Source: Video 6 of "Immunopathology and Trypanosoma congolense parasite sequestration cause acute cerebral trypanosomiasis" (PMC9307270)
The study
The authors infect C57BL/6J mice with one of two strains of T. congolense, a parasite that lives in the bloodstream, and use live imaging through surgical windows to count parasites in the vessels of several organs and to class them as flowing (displaced along the field with the red blood cells) or sequestered (not displaced).

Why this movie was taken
It is one of several example recordings from different organs and flow speeds. It shows small vessels of the pancreas in a living, anaesthetised mouse, day 6 after infection with strain 1/148, not perfused, with blood flow unblocked and slow. Single panel. Cyan: Hoechst, DNA of both host cells and parasites (parasites have a nucleus and a kinetoplast). Yellow: 70 kDa FITC-Dextran, injected to fill the vessel space; red blood cells and parasite bodies are identified by their contrast against it. The printed clock runs from 00:00 to 00:29, apparently min:s (units not printed). Scale bar length is not stated.

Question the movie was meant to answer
How do parasites inside a pancreatic vessel behave, relative to the vessel wall and the blood cells, when flow is slow?

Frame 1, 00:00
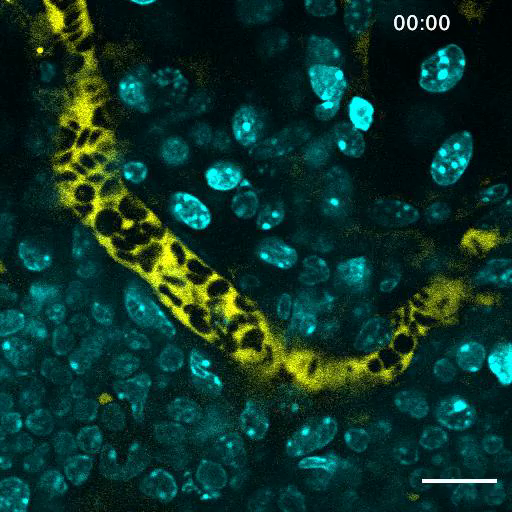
This is a small vessel, probably a venule since it is about two to three red cells wide, carrying blood through the pancreas of a mouse six days into T. congolense infection. Its endothelium normally keeps large plasma solutes inside while red cells pass in loose file, and here the barrier appears largely intact: the 70 kDa dextran stays mostly within the lumen and ends sharply along much of the wall. The surrounding nuclei, many with the bright chromocentres typical of mouse cells, belong to pancreatic parenchyma and stroma, and perhaps to immune cells.

Red cells exclude the dextran and lie crowded along the upper and middle vessel, some face-on as discs and others edge-on as slits. Their crisp outlines fit slow flow, because fast cells would smear during scanning. Plasma with few visible cells fills the lower bend.

Trypanosomes are slender, flagellated swimmers that, in other work, can attach to endothelium by the flagellum. Slow flow lowers the drag on them, so the test is whether they travel with the red cells or hold their place. Faint Hoechst signal within the lower diagonal stretch could be parasite DNA or part of a leukocyte; this single frame cannot settle its identity, or show direction of flow or attachment.

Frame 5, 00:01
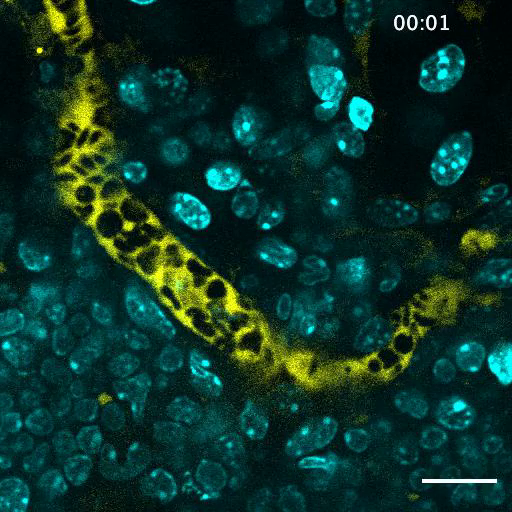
Blood in this stretch is nearly stationary but not stopped: over about one second, the upper red cells creep together toward the bend by roughly a tenth of a cell width and keep their neighbours, while those in the lower bend hold. The crisp cell outlines noted earlier therefore reflect almost stalled flow here, and this small shared step gives a first hint of its direction.

Against this slow background, the plasma in mid-lumen of the diagonal stretch is disturbed locally. A slit-like red cell there is no longer seen, an adjacent one by the upper wall has changed from a slit to a rounder, fainter profile, and a mottled patch with a faint Hoechst signal now occupies the gap. Flow would have shifted the neighbours too, so a motile trypanosome beating its flagellum and nudging or tilting red cells is a plausible cause; a cell slipping through the focal plane is the alternative.

The earlier Hoechst signal farther down the stretch spreads into a dimmer patch in the same neighbourhood. With blood barely moving, that cannot yet show attachment.

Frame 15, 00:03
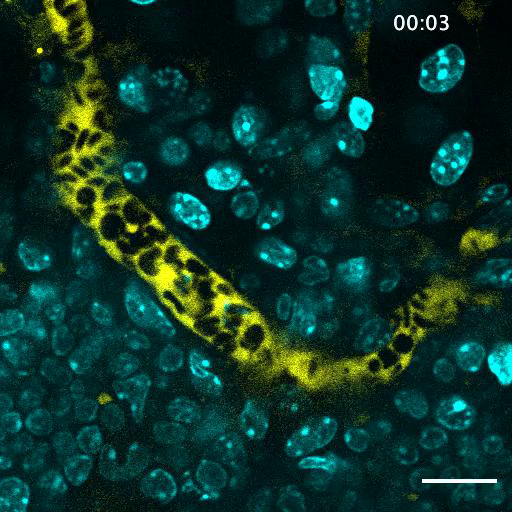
At least one motile trypanosome, and probably two, is working against the red cells in the diagonal stretch while blood on either side barely moves. The lower Hoechst signal sharpens into a slender streak about one to two red-cell widths long, then bends into a hook near the upper wall within another second. A crawling leukocyte normally reshapes over tens of seconds, so a flexing parasite now fits better.

The mid-lumen patch also resolves into a darker, dextran-excluding body with Hoechst spots, probably a second parasite coming into focus.

Nearby red cells give way: the round one by the upper wall narrows, and those around the hook rearrange. The upper files meanwhile creep only about an eighth of a cell width toward the bend, keeping their arrangement, and the bend holds. Flagellar beating, not flow, probably drives the local stirring. Both signals stay in their neighbourhood, but blood this slow leaves attachment unproven.

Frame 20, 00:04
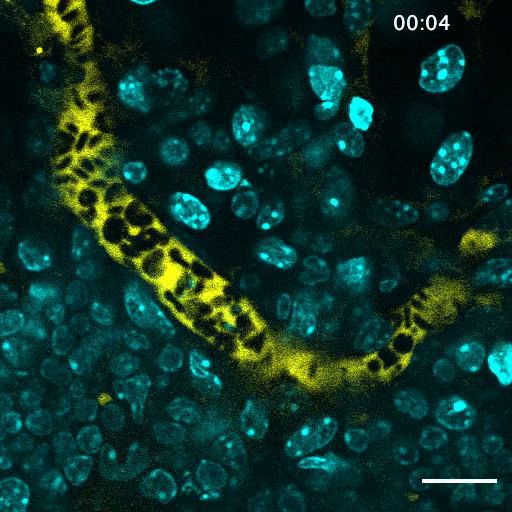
The lower trypanosome keeps flexing and pushing among the red cells without leaving its stretch of vessel. In about a second its hook against the upper wall opens or folds away. A compact Hoechst spot now lies deeper in the lumen, with a fainter one left near the hook's former place; these could be nucleus and kinetoplast, or two parts of a body mostly out of focus. A change this fast fits flagellar beating, though the steps between are not resolved.

Red cells around it yield: the rounded one just downstream of the hook becomes angular, probably tilted or squeezed, and another dark profile now sits beside it. Near the upper wall, a plasma-filled gap opens where red cells lay, and one cell turns from rounded to slit-like.

The mid-lumen body stays within about a red-cell width while its Hoechst pattern shifts, as expected of a second parasite wriggling in place. Upstream red cells creep only about a seventh of a cell width toward the bend, without changing arrangement, and the bend holds. This stirring is therefore local, and contact with the wall looks brief rather than a demonstrated anchor.

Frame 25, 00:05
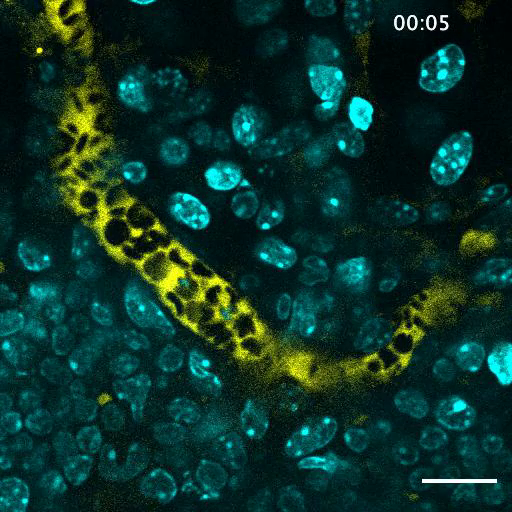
The two presumed trypanosomes keep working in place, and their motion repacks the red cells around them in nearly stalled blood. In about a second, the lower parasite's two Hoechst spots give way to one compact spot nearer mid-lumen, a shift of only about half a red-cell width. That fits a body flexing or turning through the focal plane rather than swimming along the vessel.

The plasma gap by the upper wall partly closes as curved, dark red-cell profiles move or tilt into it, and the angular cell just downstream rounds up again. Such quick recovery is expected of deformable red cells once a push eases.

In mid-lumen, the Hoechst signal now sits at the edge of a rounded, red-cell-sized profile. Part of the dark body I assigned to the second parasite may therefore be a red cell it is pressing against.

The slow creep toward the bend goes on: upstream red cells move another tenth of a cell width or so, about half a width in all since the start, while the bend holds. The mid-lumen DNA meanwhile shifts about a quarter of a red-cell width the other way, so this parasite is flexing or swimming rather than simply drifting.

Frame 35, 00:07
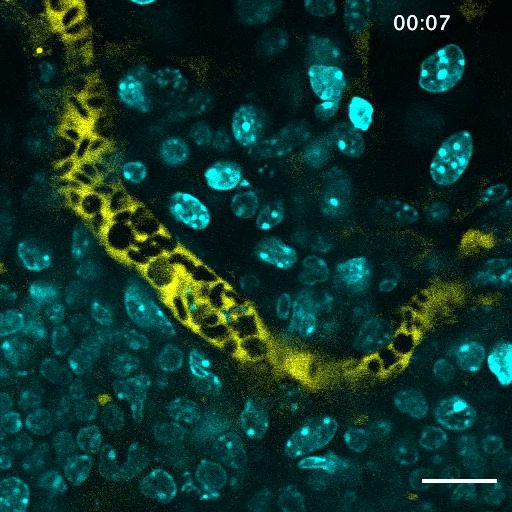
Both presumed trypanosomes keep wriggling in place while blood goes on creeping toward the bend. The mid-lumen parasite's Hoechst signal shifts toward the lower parasite by up to about a red-cell width, then resolves into two spots in a line. These could be nucleus and kinetoplast in a body now lying more in the focal plane. The rounded profile it pressed against gives way to a thin, irregular dark shape and then mostly to plasma, while a red cell by the upper wall is drawn out into a curved strip. Upstream red cells creep together by about a quarter of a cell width over the same two seconds without changing shape or order, so beating probably tilted or displaced these nearby cells.

The creep is a little faster in the second of these seconds, while nearby tissue nuclei stay fixed. Cells in the bend still hold, so the blood must be packing together or leaving this plane.

The lower parasite stretches from its compact spot into a streak toward the upper wall. It may touch the endothelium there, but so small an advance barely tests anchorage.

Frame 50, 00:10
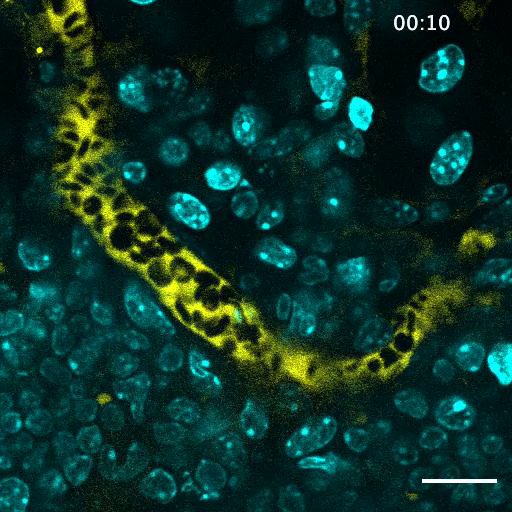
The lower trypanosome keeps working beside the upper wall, while the mid-lumen one drops out of view. For about a second the lower parasite's Hoechst signal is a slender rod reaching from the lumen to the endothelium. It then shortens to a compact spot and ends as a bent signal at the wall, flanked by a small plasma pocket. Its return to the same patch of wall weakens my earlier reading of brief contact and makes adhesion, perhaps by the flagellum, more plausible.

The mid-lumen parasite's two spots become one by about 8 seconds, and that is gone at 9 and 10 seconds. It probably swam or rolled out of focus, though it could have joined its neighbour.

As it vanishes, plasma fills its site and red cells bunch beside the wall just upstream of the lower parasite. Rounded red cells later refill part of that gap, and cells just downstream deform. The creep from upstream stops after about 8 seconds and the bend holds, so local beating rather than flow best explains this stirring, and anchorage remains untested by flow.

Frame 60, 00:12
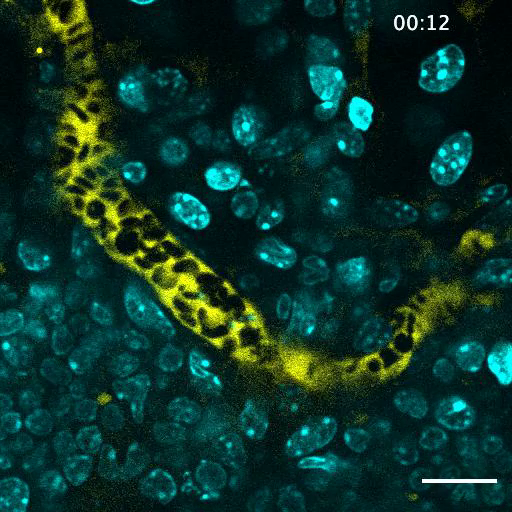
A second trypanosome is again visible in mid-lumen, so the one I lost was probably out of focus rather than gone, though a different parasite arriving there is possible. By about 11 seconds a short Hoechst streak sits in plasma upstream of the lower parasite. The rounded red cell next to that spot has given way to a plasma channel with an oval cell by the upper wall, as a beating body pushing between cells could do.

From about 11 seconds the blood creeps forward again after its pause: upstream red cells advance together by about a quarter of a cell width over two seconds while tissue nuclei stay fixed and the bend holds. In the second of these, the mid-lumen streak shortens to a spot and shifts downstream by up to about 0.4 of a red-cell width, two to three times as far as the blood. This parasite may be carried along in part, but swimming or bending must add to it. The lower one keeps its two Hoechst spots, one luminal and one by the upper wall, nearly in place as red cells pack in behind it. That modestly favours wall attachment, but cells just downstream hardly move either, so crowding could also hold it.

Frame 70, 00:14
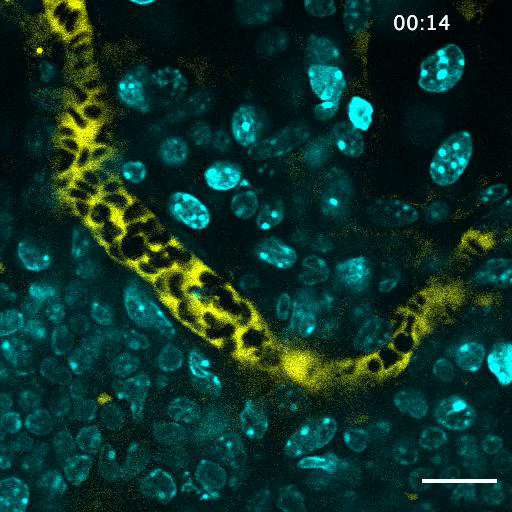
The two trypanosomes now diverge: the mid-lumen one moves slightly against the blood, while the lower one drops out of view. By about 13 seconds the mid-lumen parasite's Hoechst spot stretches into a streak beside the upper red cells. Between 13 and 14 seconds it becomes a broader, two-part signal a little under half a red-cell width upstream, just as upstream red cells creep a similar or smaller distance toward the bend. Flow cannot have carried it that way, so swimming or bending back from a hold, perhaps by the flagellum, is likely, and my suggestion that it was drifting with blood weakens.

The lower parasite's luminal Hoechst spot first brightens as its wall-side spot fades; by 14 seconds neither is seen, and dark red-cell profiles lie along its former wall site. It may have detached or rolled out of focus, so lasting attachment to that patch remains unproven. Nearby red cells deform and repack into the plasma space, while the bend still largely holds.

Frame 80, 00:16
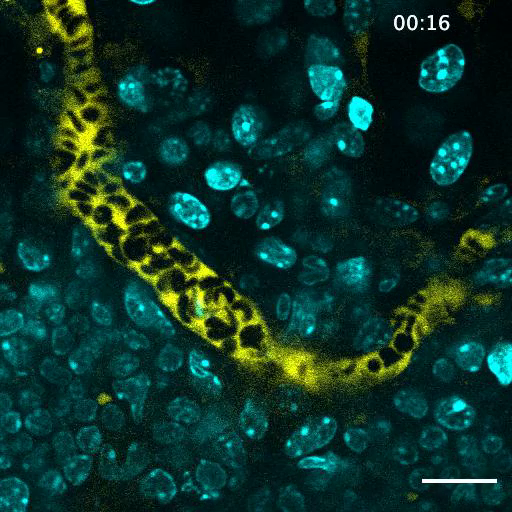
One visible trypanosome keeps thrashing among the red cells, now reaching across the lumen rather than travelling steadily along it. By about 15 seconds its two-part Hoechst signal has shifted roughly half a red-cell width toward the lower wall and nearly as far downstream, and become compact. By 16 seconds it is a streak about a red-cell long lying across the vessel. The small upstream move I noted therefore looks like part of a back-and-forth bending cycle, not sustained swimming against the blood.

Red cells rearrange around this body. A plasma pocket opens beside the lower wall, then a curved red cell settles next to the streak, while cells on the other side break into thin, irregular dark profiles, probably tilted or squeezed by the beating. Upstream cells creep only about a tenth of a cell width and the bend holds, so flow cannot explain the stirring.

Only one DNA signal is clear, so it could belong to either parasite. It stays off the wall in this plane, leaving any flagellar attachment unseen.

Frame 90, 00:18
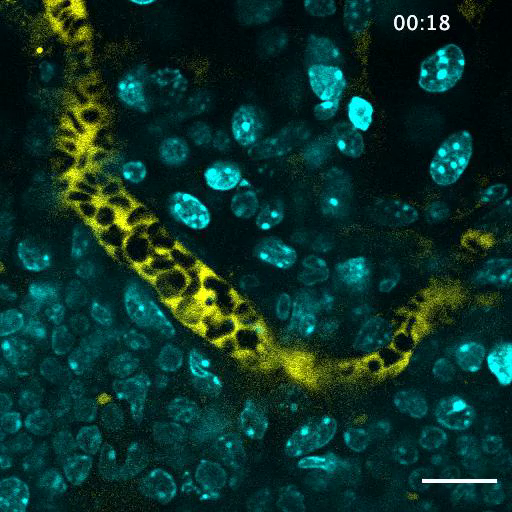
The two-parasite reading gains support, as one trypanosome turns in mid-lumen and a second DNA signal appears beside the upper wall, downstream by the large round red cell. By about 17 seconds the crosswise streak gives way to a faint one lying more along the vessel, while a weak Hoechst signal emerges at the wall. They lie roughly two red-cell widths apart, probably too far to be one parasite's nucleus and kinetoplast. The wall signal could be the lower parasite returning to focus, but nothing links them continuously.

By 18 seconds the mid-lumen signal has become a small, round, dextran-excluding profile with a faint Hoechst centre, far narrower than a red cell. This fits a slender body turned end-on through the focal plane. Plasma opens around it as the red cell by the lower wall fades, probably tilting or leaving the plane.

The large round cell shifts slightly away from the wall signal, as if nudged. Upstream cells creep only about a tenth of a cell width and the bend holds, so anchorage remains untested.

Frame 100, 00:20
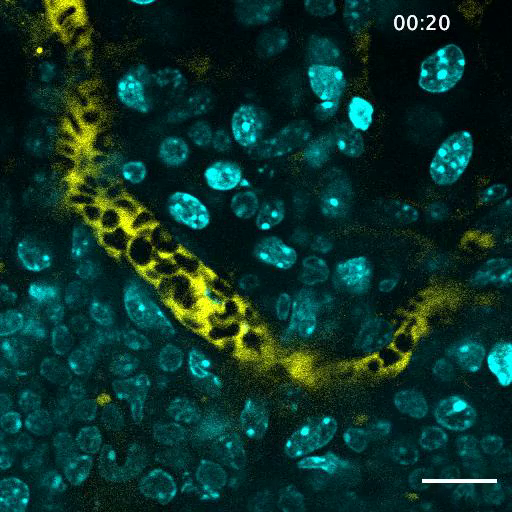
The mid-lumen trypanosome turns from end-on back to lengthwise and shifts toward the upper wall while largely holding its place along the vessel. By about 19 seconds its small round profile gives way to a short Hoechst streak beside an upper-wall red cell. By 20 seconds that streak is about a red-cell long, with a brighter spot at each end, possibly nucleus and kinetoplast. Upstream red cells creep up to about a quarter of a cell width toward the bend over the same interval. This parasite does not clearly advance with them, which modestly favours a hold or active swimming, though flexing could mask so small a drift.

Its beating probably drives the local repacking: the upper-wall red cell is drawn into thin or curved dark profiles, and the faint cell beside the lower wall gives way to plasma.

The downstream DNA signal at the wall disappears, then a faint one appears about half a red-cell width upstream and more luminal. If it is the same parasite, it is not firmly fixed at that wall site. The bend still largely holds.

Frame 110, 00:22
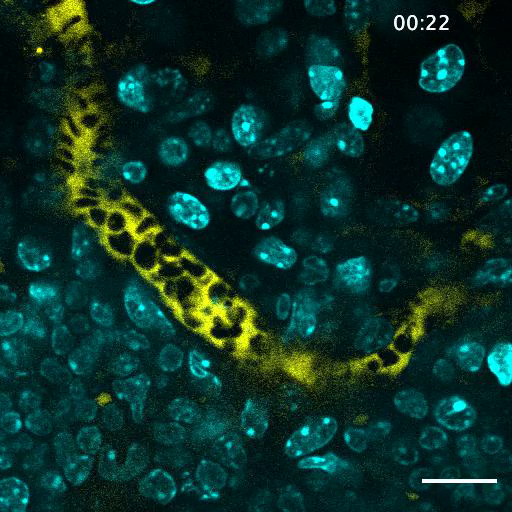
The mid-lumen trypanosome swings back and forth while blood creeps past, but over these two seconds it ends up about as far downstream as the blood does. By about 21 seconds its Hoechst streak has become a fainter spot more than half a red-cell width downstream. By 22 seconds faint DNA signal has swung part of the way back, among small dark profiles too narrow for face-on red cells, probably folds of a slender body crossing the focal plane. Over the same interval, upstream red cells advance together by about a quarter of a cell width, and the DNA gains roughly a third. The return swing against this creep needs bending or swimming, but the net movement does not separate a tethered parasite from a drifting one, and no attachment point is visible.

The downstream DNA signal brightens and shifts slightly farther downstream at 21 seconds, then vanishes. Seeing both signals together again supports two parasites.

Between them, a rounded red cell becomes a curved strip by the upper wall as plasma opens beside it, probably pushed by beating. The bend still holds, so incoming cells must be packing together or leaving this plane.

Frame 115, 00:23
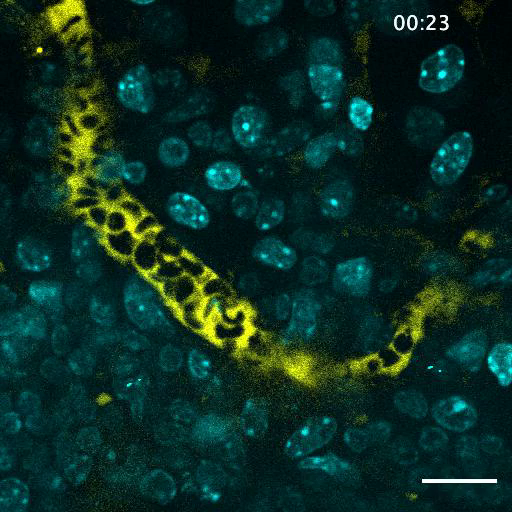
The visible trypanosome keeps its place while the blood around it pauses. Its Hoechst signal, scattered among small dark profiles at 22 seconds, becomes a short streak in the same part of the lumen, with thin curved dark profiles alongside, as expected if a flexing, slender body has turned more into the focal plane. Upstream red cells and those in the bend barely move, so this second offers no test of anchorage against flow.

Red cells next to the parasite still change shape. The rounded one by the upper wall flattens, and just downstream two dark crescents now lie nested, separated by plasma. The lower is probably a bent red cell. The narrower upper one could be another, or the second parasite's body with its DNA out of plane.

Tissue nuclei dim and some change profile together, suggesting a small focus shift, so the missing downstream DNA signal does not show that parasite has left.

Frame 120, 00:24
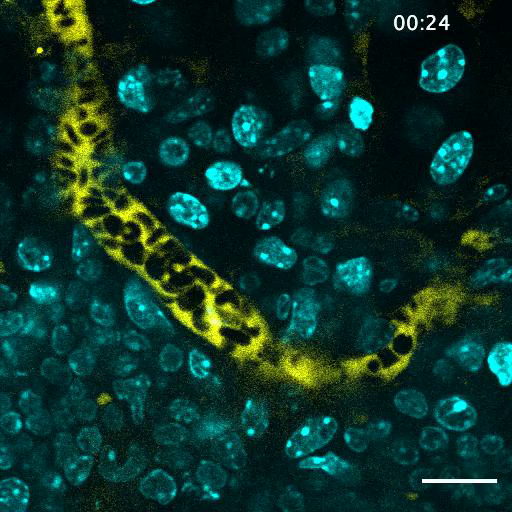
Blood lurches forward past the visible trypanosome, by far the largest step so far. In one second red cells in the diagonal stretch move toward the bend by roughly half a cell width, several times any earlier step, while tissue nuclei stay in place. Dextran also brightens toward both ends of the vessel, as if it fills there, but the nuclei change section too, so a brief jolt of the tissue, perhaps with a pressure pulse, may be the cause.

The parasite's DNA signal swings across the lumen toward the lower wall, spreads into two parts, and gains only about a quarter to a third of a red-cell width downstream. It therefore follows the blood roughly half as far. This lag adds modest support for a tether or active swimming, although bending alone could produce it and no attachment point is visible.

The parasite now lies in a plasma channel with red cells on both sides. The nested crescents are gone: the upper gives way to hazy plasma and the lower flattens into a bar, as a deformable red cell could when beating or crowding presses on it. Refocusing may contribute.

The bend still holds, so the incoming cells are probably packing closer or leaving this plane. The second parasite is not identifiable.

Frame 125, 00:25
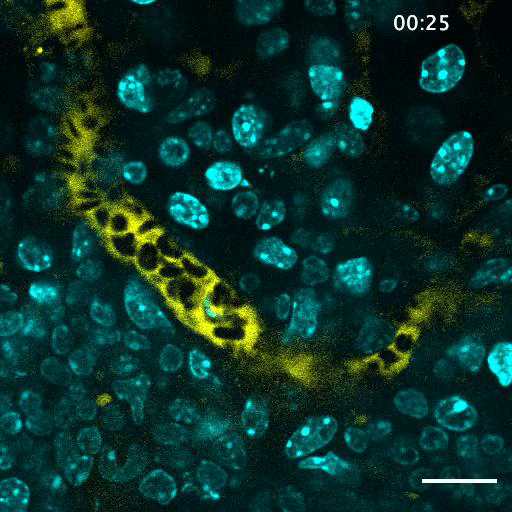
The blood slips back by about half a red-cell width, undoing most of its last advance, while the visible trypanosome shifts back only about half as far. A recognisable group of red cells upstream of the parasite moves away from the bend with its arrangement largely intact, while tissue nuclei keep both their places and their sections, so this is probably real movement of blood. Recoil of a pressure pulse against resistance downstream could cause it, but no pressure is shown.

The parasite's DNA signal becomes a curved streak hugging the upstream side of a plasma pocket, about a quarter of a red-cell width upstream of where it was. It has now followed the blood in both directions but each time by about half as much. That fits a loose tether, though bending, swimming or contact with slower neighbouring cells could also account for it and no attachment is visible.

Dextran fades at the vessel's ends and its outline narrows. Because the surrounding nuclei look unchanged, the vessel may have partly emptied or moved slightly out of plane by itself. Cells in the bend largely hold, and a second parasite cannot be identified.

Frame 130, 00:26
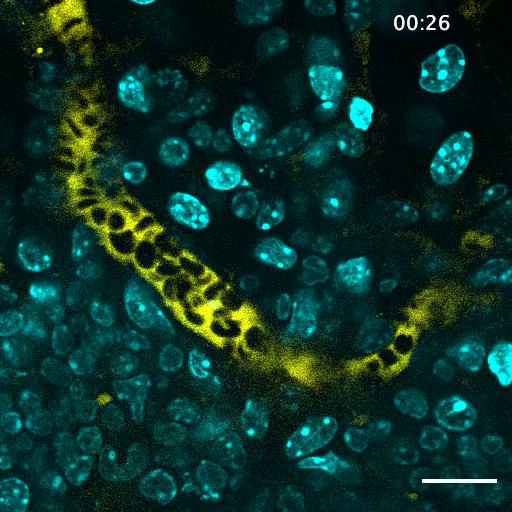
The visible trypanosome stays at the same point along the vessel but turns or bends mostly out of focus, while the blood around it slips back slightly further. Its curved DNA streak fades to a faint spot in bright plasma, shifted by no more than about a quarter of a red-cell width. Thin, curled dark profiles just upstream may be folds of its body or tilted red cells.

The upstream red cells keep their arrangement and move away from the bend by roughly a sixth of a cell width, with tissue nuclei fixed. The vessel's ends regain cell detail, so focus has partly recovered, yet these cells have not sprung forward again; the earlier retreat was therefore probably real movement of blood.

Beside the parasite, a bar-shaped red cell becomes a notched cup and a curved one appears by the lower wall, consistent with beating, though refocusing contributes. Holding place still fits a tether, but no attachment is visible, and the second parasite remains unidentified.

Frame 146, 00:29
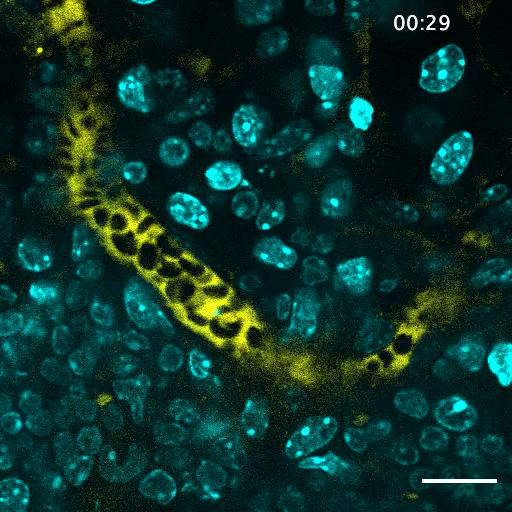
The visible trypanosome keeps bending across the lumen and drifts a little way along it. By about 27 seconds its DNA signal has sharpened and swung roughly a third of a red-cell width toward the upper wall. Within about a second it starts back, and by 29 seconds it lies slightly past its starting place across the lumen and about a third of a red-cell width farther downstream.

Nearby red cells follow this cycle. A rounded cell appears just downstream of the signal, then gives way to plasma, while the notched cell flattens into a bar and becomes cupped again as the parasite swings back. This repeat strengthens the case that beating indents it, though tilting could also contribute.

Upstream red cells resume their creep toward the bend by about a tenth of a cell width, while tissue nuclei and the bend hold.

The parasite's DNA thus moves at least as far downstream as the blood over these seconds. Flow is almost stalled, so the study's test of displacement with the red cells has little power here, and a flagellar tether remains possible rather than shown. The second parasite remains unidentified.

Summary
This small pancreatic vessel, probably a venule, holds crowded red cells in nearly stalled blood, with at least one and probably two motile trypanosomes beating among them. Flexing Hoechst signals revealed the parasites from 3 s. By 5 s, two signals lay in the diagonal stretch. Their DNA repeatedly changed between spots and streaks, as expected of slender bodies bending through the focal plane, while adjacent red cells tilted, indented and rebounded within seconds.

Upstream blood crept toward the bend from the first second, at roughly a tenth of a red-cell width per second, pausing at 8–10 and 22–23 s. It had moved about two cell widths by 23 s. It lurched about half a width forward at 24 s and fell back by 25–26 s, after a brief jolt of the tissue. Red cells in the bend stayed put throughout.

The lower signal left and returned to one wall region (3–12 s), then was lost at 14 s. Signals appeared together again at 17–22 s, but only one remained identifiable afterwards. It swung across the lumen until 29 s. Parasite identity was not continuous across these gaps.

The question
Partly answered. In slow flow, the parasites wriggle among the red cells, contact the upper wall region repeatedly and swing against or lag behind the blood over single seconds (13–14 and 24–25 s). On that scale they do not simply drift.

The whole clip tempers this. If the mid-lumen signal is one parasite from 1 to 29 s, its DNA moved downstream about two red-cell widths, as far as the upstream red cells did, so it was not clearly sequestered by the study's definition. If the final signal is instead the lower parasite, it ended close to where it began. The frames cannot decide between these. No flagellar attachment is visible. The blood crept at about half a micrometre per second if a red cell is about 6 µm wide, whereas free T. congolense can swim at around 20 µm/s in mouse blood [PMC4752354]. Holding place here therefore needs no anchor, and swimming, crowding and tethering all remain possible. One image per second also leaves individual flagellar beats unresolved.

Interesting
1. Red cells in the bend hold for all 29 s while upstream cells creep in by about two widths. The creep weakens toward the end of the diagonal stretch. This could mean downstream plugging, adhesion to endothelium or a side exit out of plane. I am confident they hold, not why. Three-dimensional imaging with an endothelial label and a platelet or fibrin marker, alongside uninfected mice, would separate these.

2. Red cells beside the parasites deform and recover (4–5 and 27–29 s). Beating could stir stalled plasma and mechanically stress red cells, though tilting and focus shifts contribute. I am moderately sure beating contributes. Faster volumetric imaging with a fluorescent parasite and a red-cell membrane label, compared with parasite-free stalled vessels, would test this.

3. The two presumed parasites stay within about two red-cell widths of each other. This could reflect a local adhesive site, or just trapping by stalled cells. My confidence is low with one vessel. Mapping parasite positions against endothelial adhesion molecules, before and after flow is restored, would distinguish them.

